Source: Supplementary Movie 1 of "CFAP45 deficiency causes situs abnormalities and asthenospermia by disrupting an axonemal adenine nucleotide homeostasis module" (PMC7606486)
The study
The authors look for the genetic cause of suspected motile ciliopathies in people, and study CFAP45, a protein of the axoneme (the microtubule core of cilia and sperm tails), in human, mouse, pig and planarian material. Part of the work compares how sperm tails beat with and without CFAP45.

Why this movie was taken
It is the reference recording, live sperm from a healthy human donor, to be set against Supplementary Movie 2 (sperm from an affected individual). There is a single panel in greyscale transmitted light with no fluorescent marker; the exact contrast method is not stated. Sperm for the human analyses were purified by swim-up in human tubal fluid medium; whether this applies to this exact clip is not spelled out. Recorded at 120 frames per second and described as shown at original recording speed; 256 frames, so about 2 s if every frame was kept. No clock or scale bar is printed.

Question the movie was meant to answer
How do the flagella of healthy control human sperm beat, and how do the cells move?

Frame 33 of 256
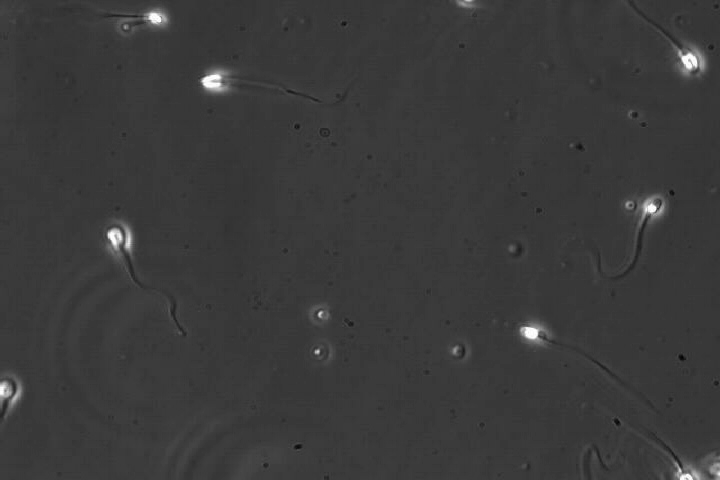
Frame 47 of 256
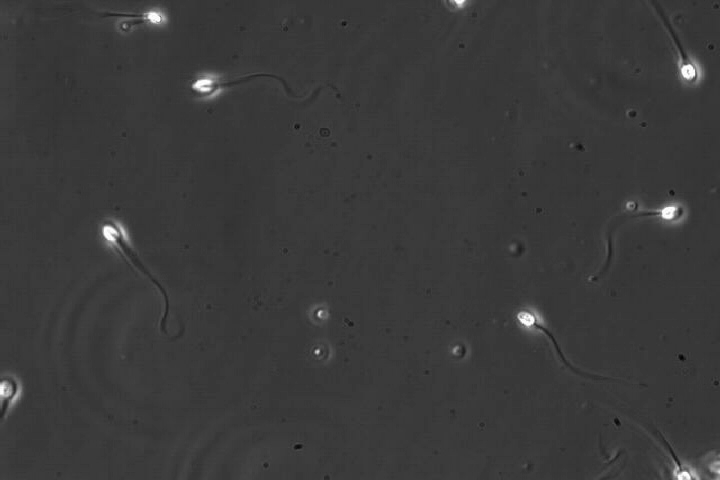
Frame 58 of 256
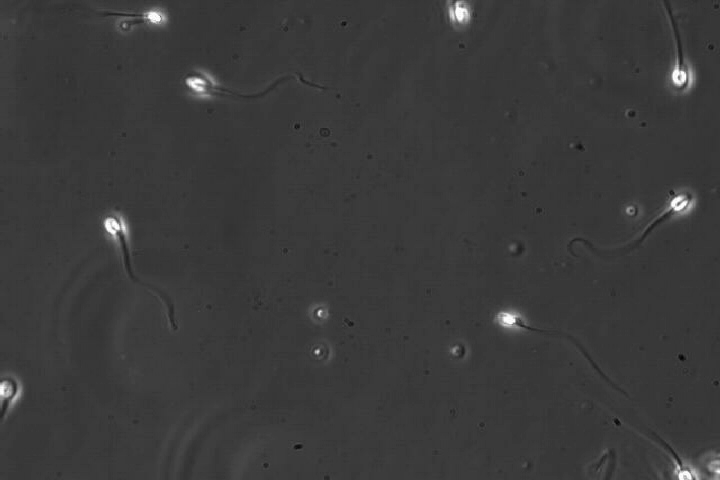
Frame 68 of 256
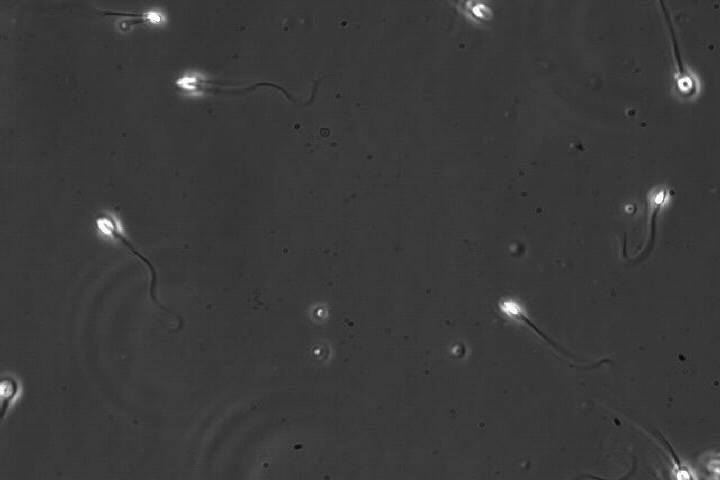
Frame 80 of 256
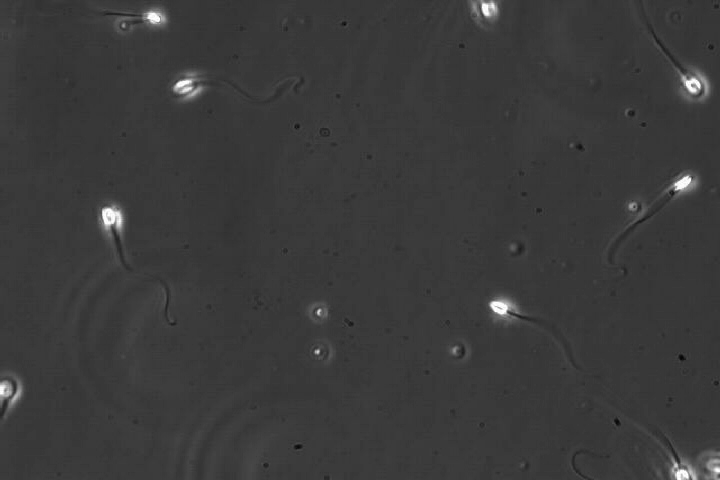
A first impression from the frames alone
A cell whose head stays broad still has a slow, regular rhythm, so rolling may not explain the low beat rates. This head reaches the same side of its path near frames 37, 88, 139-145, 187-190 and 241, about every 51 frames (0.43 s, or 2.3 per second if every frame was kept). The tail takes a similar arc at these times. The head outline stays broad or ring-like and never becomes the narrow blade seen in the particle's cell, so full rolling is less evident here. The summary suggested that rolling hides reversals and makes the beats look slow. A slow, steady rhythm in a cell with little sign of rolling favours a truly slow beat (cool sample, low energy, altered medium) or a wrong time base. The notes did see its mid-tail vanish, so its beat is not strictly planar.

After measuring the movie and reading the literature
Slow head swing hides a fast tail beat
A human sperm cell that seems to beat only about twice a second is in fact sending waves down its tail about 12 times a second, on top of a slow swing of about 2.3 times a second.

The first reader saw one sperm at the right edge whose head returned to the same side about every 51 frames while its outline stayed broad, and suspected a truly slow beat or a wrong clock. Both visible facts hold. Tail direction and head position peak at 2.34 Hz, and head aspect ratio stays below 1.6, whereas the same measure finds a blade in the top-left cell.

The inference fails because that rhythm is not the basic beat. In close-spaced strips the tail reverses several times within one swing. Traced along the tail, the tangent angle oscillates at about 12.3 Hz at 5 of 5 stations from 22 to 70 px behind the head; amplitude grows and lag rises one frame per 12 px. That is a bending wave travelling tailward, about five per slow swing. Static particles barely move in that band. A second, simpler method finds slow plus fast components cleanly in 3 of 5 cells of this movie, weakly in a fourth, and cannot decide the fifth.

What causes the slow swing is not tested: there is one focal plane and no roll marker. Head-centre brightness cycles with it (correlation 0.92, none of 2,000 shuffles as high), and fast lines near 9.9, 12.3 and 14.7 Hz are spaced by the slow rate, as expected if the cell carrying the beat slowly changes orientation. Three results count against a complete roll: the head never goes edge-on, the local bend itself carries the 2.3 Hz rhythm, and near the head the fast amplitude varies once rather than twice per cycle. Tilted precession, rocking, or a slow change in beat asymmetry remain open.

The clock looks roughly right. The paper states 120 fps; with an assumed scale, cells travel 19-54 um/s against a control mean of 55 um/s. An error under two-fold, or a cool stage, cannot be excluded; 11-14 Hz is below the 20 Hz reported for tethered sperm.

In the patient movie, 6 of 6 tracked heads show a 7.5-12.3 Hz component, and 1 of 6 a dominant slow swing; tails were not traced.

The source passages, Fig. 1 and Supplementary Fig. 2 give no sperm beat or roll rate. The literature already warns that projected beats of rolling sperm contain rolling frequencies and that head brightness can report turning. This is an ordinary case; its lesson is not to read beat frequency from head swings.

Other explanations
1) Truly slow 2.3 Hz beat (cool, low-energy or altered medium), the reader's reading: contradicted by the 12.3 Hz travelling wave; under 3%.
2) Wrong time base: paper states 120 fps. With an assumed 0.40-0.45 um/px (no scale bar), average path speeds are 48-54 um/s (mid), 32-36 (top), 25-28 (right), 19-21 (left), against a published control mean of 55 +/- 8 um/s. Three of four cells are slower than that mean, so an error below about two-fold is not excluded; a several-fold error is unlikely (3%).
3) Moderately slow beat (10-14 Hz) from a cool sample, as a contributor: not testable; stage temperature of this clip is not stated (37 C is stated for the 80 fps dark-field clips). About 30%.
4) In-plane yaw or slowly changing beat asymmetry without 3D motion: fits the broad head, the 2.3 Hz bend and the once-per-cycle envelope; does not alone explain the brightness cycle, though phase-halo orientation might. About 25%.
5) Tracking noise or filter ringing: rejected; unfiltered spectra agree at 5 stations with growing lag and static particles barely move.

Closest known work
Nearest: PMC8249298 (opened, passages): free human sperm in 3D roll 7.8 +/- 2.7 turns/s; it says a 2D projection of a rolling sperm contains rolling frequencies and may look non-periodic. Same kind of mixed signal; our slow rate is lower and measured in 2D only. Nothing general is left as new; only one broad-headed cell at 2.3 Hz.
PMC5680276 (opened): tethered human sperm beat about 20 Hz; rolling accompanies an almost planar beat. Ours are free and slower.
PMC4354980 (opened): mouse sperm head brightness reports roll; there it matches the beat rate, here the slow brightness cycle spans about 5 beats.
PMC9790903 (opened): optically trapped human sperm roll at about 4-8.7 Hz at 25 C.
PMC10729817 (opened): head contrast depends on focal plane; rotation direction cannot be settled in 2D.
PMC11809349 (opened): simulated slow head precession with small fast wobble; cites 10-20 Hz beat for human sperm.

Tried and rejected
Head aspect ratio as a roll clock for this cell: too small, blurred by saturation. Bright halo crescent as roll marker: stays on one side by eye, probably optical. Peak counting after band-pass: not trusted, a 6-20 Hz filter gives peaks from noise; replaced by unfiltered spectra and wave lag. Circular tail tracking of mid and top cells failed with jumps over 100 deg; replaced by the line method, which still failed for the particle cell. First seeds for 5 of 6 Movie 2 cells were wrong, redone. One static-dot control gave no value, repeated. PMC4804285: no matching passage.

